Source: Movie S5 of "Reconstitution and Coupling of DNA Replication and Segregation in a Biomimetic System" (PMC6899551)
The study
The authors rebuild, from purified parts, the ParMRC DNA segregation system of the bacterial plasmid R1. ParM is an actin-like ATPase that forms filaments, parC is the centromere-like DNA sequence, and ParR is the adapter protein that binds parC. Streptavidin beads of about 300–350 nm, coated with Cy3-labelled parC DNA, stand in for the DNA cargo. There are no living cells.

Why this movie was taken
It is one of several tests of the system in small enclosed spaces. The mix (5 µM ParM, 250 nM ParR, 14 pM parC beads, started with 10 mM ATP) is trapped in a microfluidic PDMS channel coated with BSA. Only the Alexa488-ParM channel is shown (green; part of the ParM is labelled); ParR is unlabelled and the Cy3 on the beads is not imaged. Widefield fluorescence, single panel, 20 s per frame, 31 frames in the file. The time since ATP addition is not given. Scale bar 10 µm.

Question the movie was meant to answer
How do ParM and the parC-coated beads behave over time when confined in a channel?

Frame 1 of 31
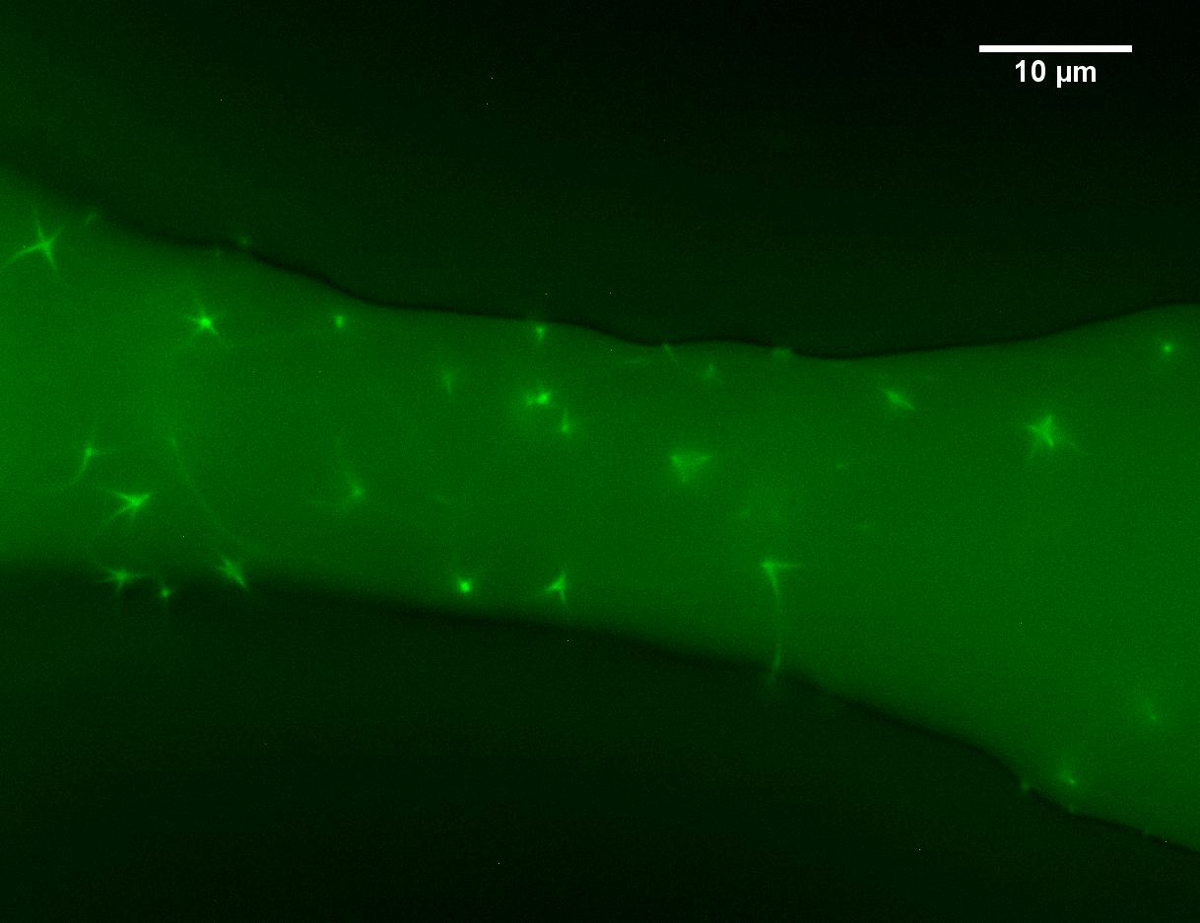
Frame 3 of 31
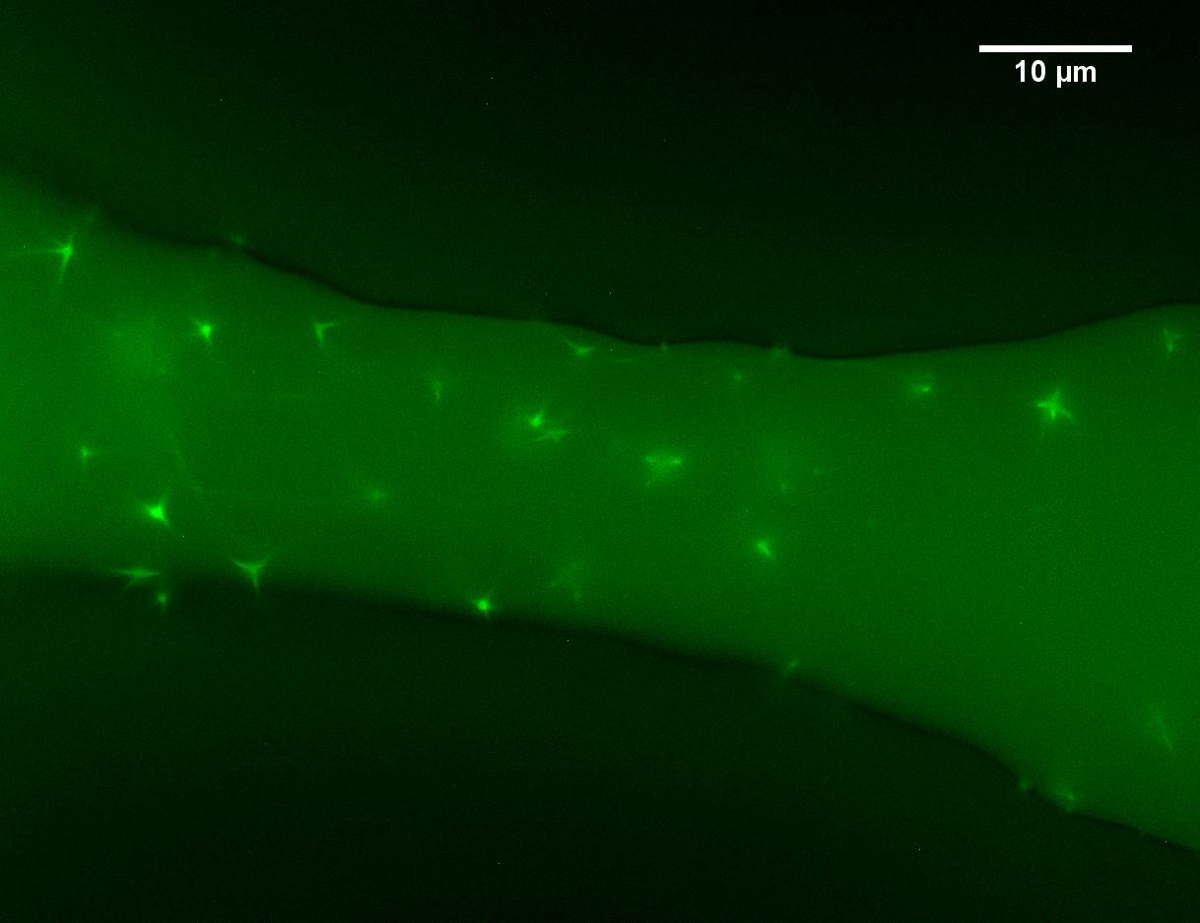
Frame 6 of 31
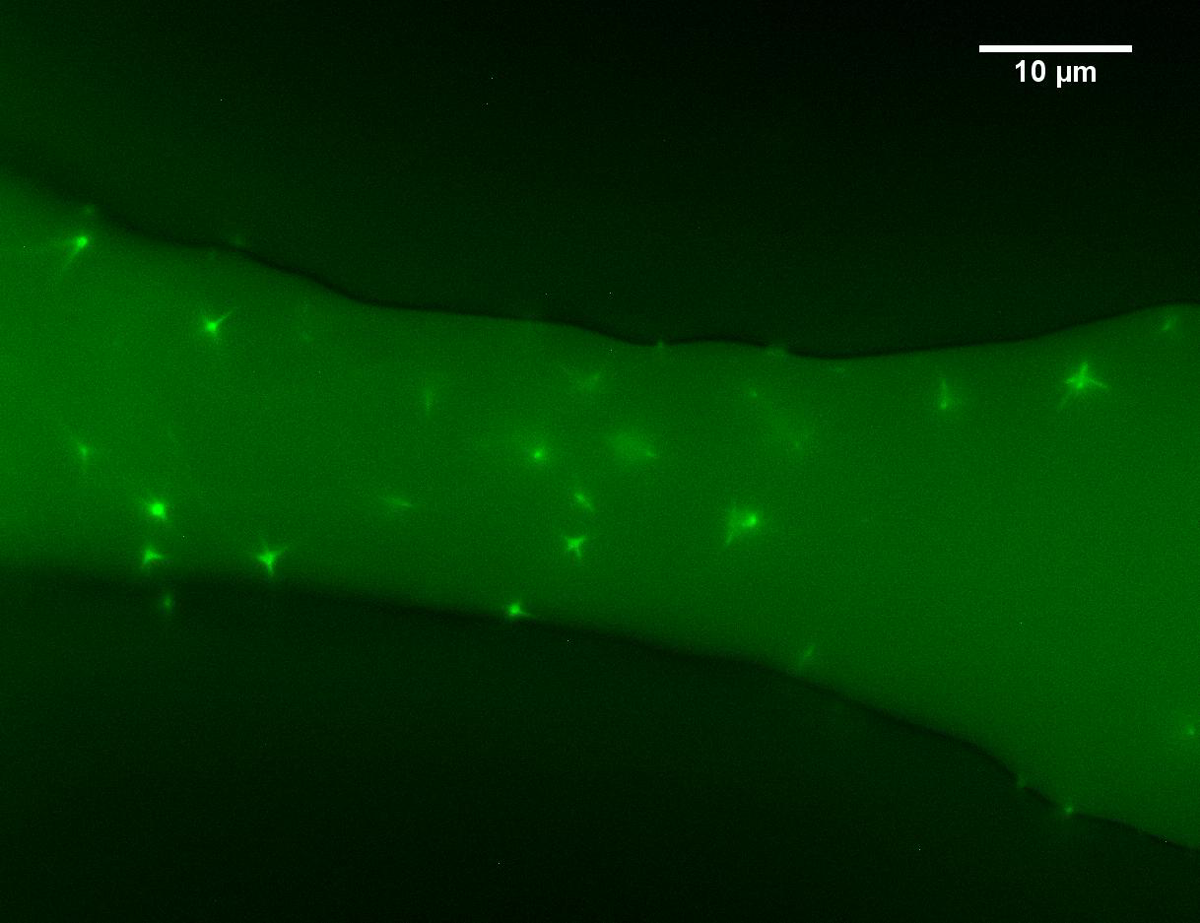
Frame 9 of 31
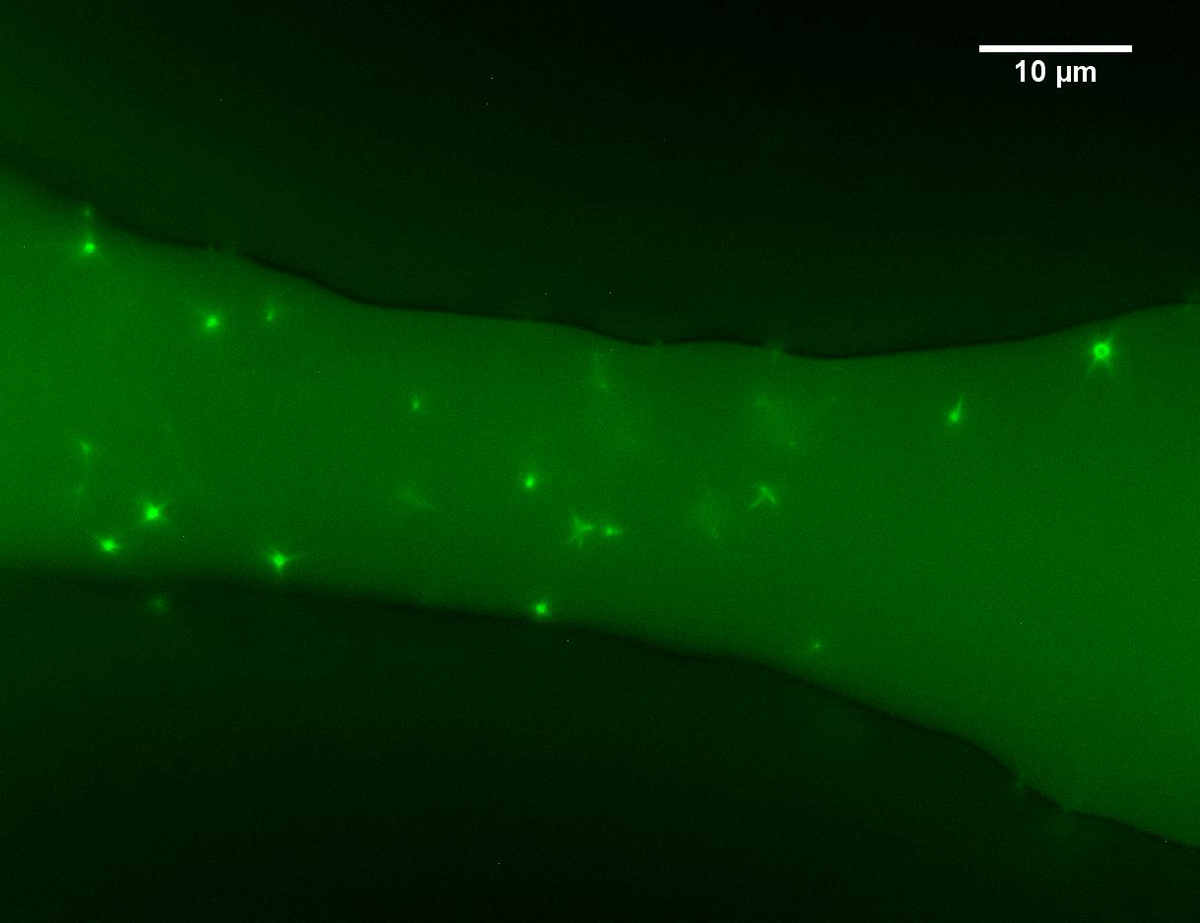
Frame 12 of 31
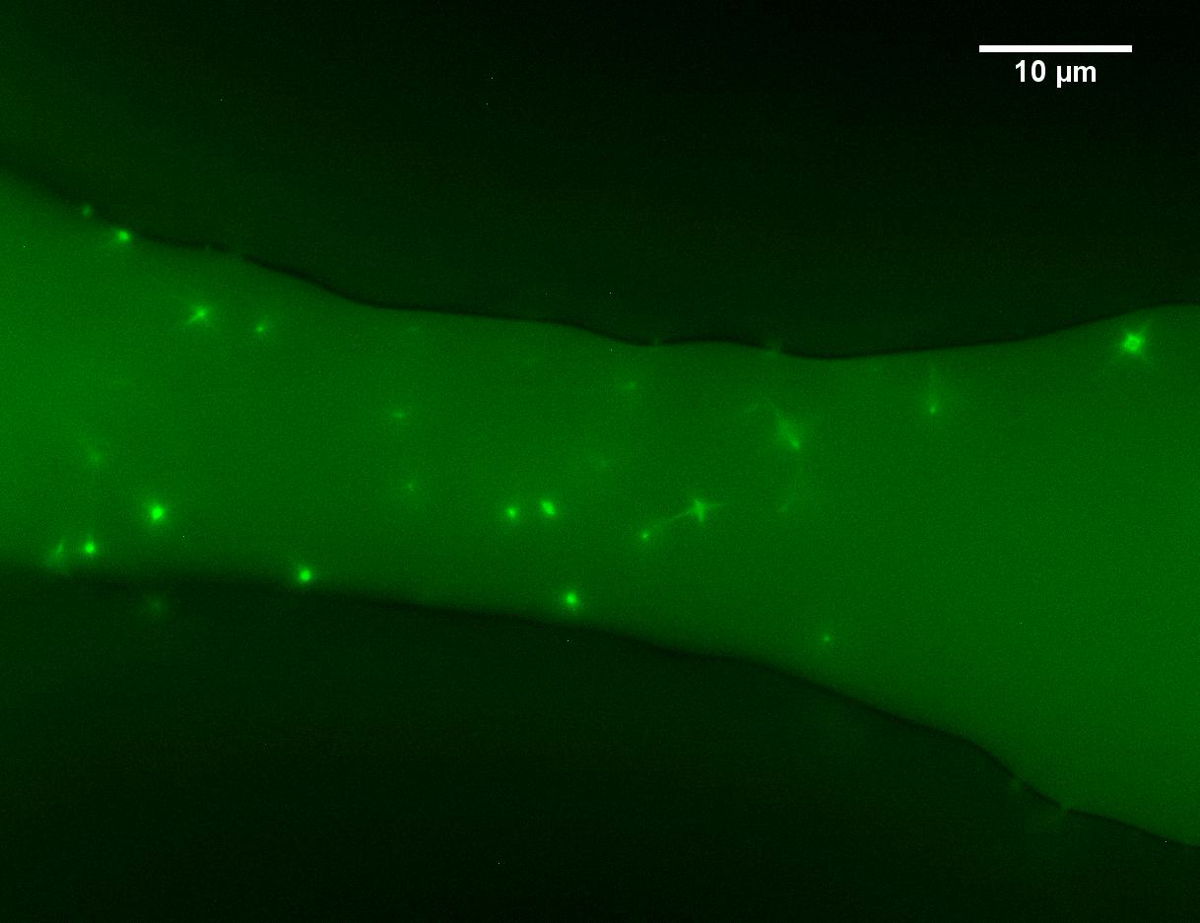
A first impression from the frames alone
Cargoes cross most of the channel width along opposite transverse paths. Seen, by eye and with an identity risk at a close encounter in frames 12-13: a compact focus that starts in the upper half descends almost continuously to the lower wall over frames 1-20, roughly 13-14 µm in 380 s. A second, armed focus descends along nearly the same line in frames 17-29 and reaches the wall close to the first. Beside that line, another focus leaves the lower wall and rises about 10 µm over frames 12-31. Each keeps its direction for hundreds of seconds with little visible arm and no stable partner. Inference: such persistence does not fit simple diffusion. Candidates are a weak convective roll, opposite flows at different depths, long filaments too thin or too far out of focus to resolve, or cargo moving along unseen ParM bundles. Two cargoes using one path suggests a spatially fixed cause rather than independent pairwise pushing.

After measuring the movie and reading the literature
DNA-coated beads glide steadily across a channel
In one movie, tiny DNA-coated beads in a mix with the bacterial filament protein ParM glide steadily for minutes across a narrow channel, on individual wandering routes rather than one shared one-way path, and what drives them is not shown.

What drives these beads is not tested here: there are no inert tracers, no reaction without ATP or ParR, no depth series and no bead channel. What can be settled is how they move, in one movie of one channel.

ParM filaments push DNA-coated beads apart. The first reader saw beads crossing the channel along neighbouring lines and suspected a fixed current or track. Two of the three named paths hold. One compact focus descends 14.3 µm, about 70% of the width, over frames 1-21. It stays round while its starred neighbour fades at the doubtful encounter; its first four frames are less secure. Another rises about 10 µm, but only after gliding along the wall. The third, the supposed second descender, made a round trip from the lower wall and back. The stage does not drift. Directed motion is common: 25 of 36 tracks move more than 2 µm, with MSD exponent 1.6 and direction memory beyond 100 s. Simple diffusion does not explain that.

A single one-way path is not supported. Neighbours are not aligned (0.00, 17 pairs), and beads at one place at different times share no direction (0.06, 12 pairs). A synthetic roll as fast as the beads would have been seen by the second test, one at half that speed would not. Weak or layered flow therefore stays open.

Pairwise pushing, the known behaviour, remains the likeliest cause by analogy, but its direct support here is thin. Beads turn somewhat more when another is within 3.5 µm (12 degrees more, p=0.012), and visible spindles occur in the same neck. Against this, only one of three measurable close passes ended in clear extra separation; the two main foci turned just 5 and 15 degrees at their meetings; neighbours show no average repulsion; and a bridging signal was seen in 2 of 12 pair-frames examined. Self-propulsion by a lopsided aster is possible, yet no tail was found.

Similar directed motion appears in 3 of 4 other movies, all unconfined, so the channel is not required. The paper reports bead relay and models wall pushing, but no figure viewed plots this movie, and the text stresses long-axis alignment. Fig 3A implies about 7 s per frame for Movie S3, not the stated 20 s, so speeds here could be threefold low. This is a modest extension of known behaviour: tracked transverse crossings, cause inferred.

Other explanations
1. Convection or fixed flow (about 12%). Observed neighbour alignment 0.00 (17 pairs, 95% CI -0.27 to 0.26) and place memory 0.06 (12 pairs, CI -0.28 to 0.40). Positive control: the place test detects a synthetic roll at median bead speed (0.40, CI 0.15-0.60) but not at half speed (0.06); the neighbour test only at twice the speed. So a strong single-layer roll is unlikely; a weak one, or opposed flows at different depths, is not excluded. S going both ways argues against a steady local current.
2. Fixed ParM track (about 8%). S reverses along the zone and its wall endpoint is about 2 µm from A's. Faint bundles are not excluded.
3. Self-propulsion by a lopsided aster (about 12%). For: R moves about 34 nm/s for 29 steps through a sharp turn, turning little at its meeting. Against: back-minus-front signal only 2 grey levels, 15 of 25 tracks positive; R symmetric (8.2 vs 8.3). No positive control for a tail.
4. Simple diffusion (<2%): MSD exponent about 1.6, direction memory >100 s.
5. Track swapping making the main paths (about 5%; higher for A f1-4 and S f15-17).

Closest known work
Nearest opened: PMC6899551 itself. Same: ParMRC beads relayed repeatedly, boundary pushing modelled. Left as new: tracked transverse crossings in the channel, and long stretches without a visible partner.
PMC11164925 (opened by passages): parC beads pushed apart by ParM in solution and to vesicle poles at about 25 monomers/s, about 60 nm/s if 2.4 nm per monomer (established value, not read there); comparable to the 53 nm/s R-S separation only if 20 s/frame holds. Differs: bipolar pairs.
PMC3281059, PMC2738636 (search abstracts only): eukaryotic actin propels single beads.
Garner et al. 2007, the bead assay the paper adapts: not found in the open collection, not read.

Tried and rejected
Stage drift: none. Shared flow field: not found, but only sensitive to a roll as fast as the beads. General repulsion between neighbours: not found. All close passes: 11 found, 3 measurable on both sides, 1 of 3 clearly separating further, so the three hand-picked separations of a check are not representative evidence of pushing. My first claim that two of three foci change heading at meetings was withdrawn: A and R turn only 5 and 15 degrees. Hidden link: A-S f14-15 only; random background is noisy because it includes foci. Comet tail: not found, no positive control. S3 automatic track jumped after about frame 19 and was not used; S1 lengths after frame 31 unreliable as one bead leaves the field.

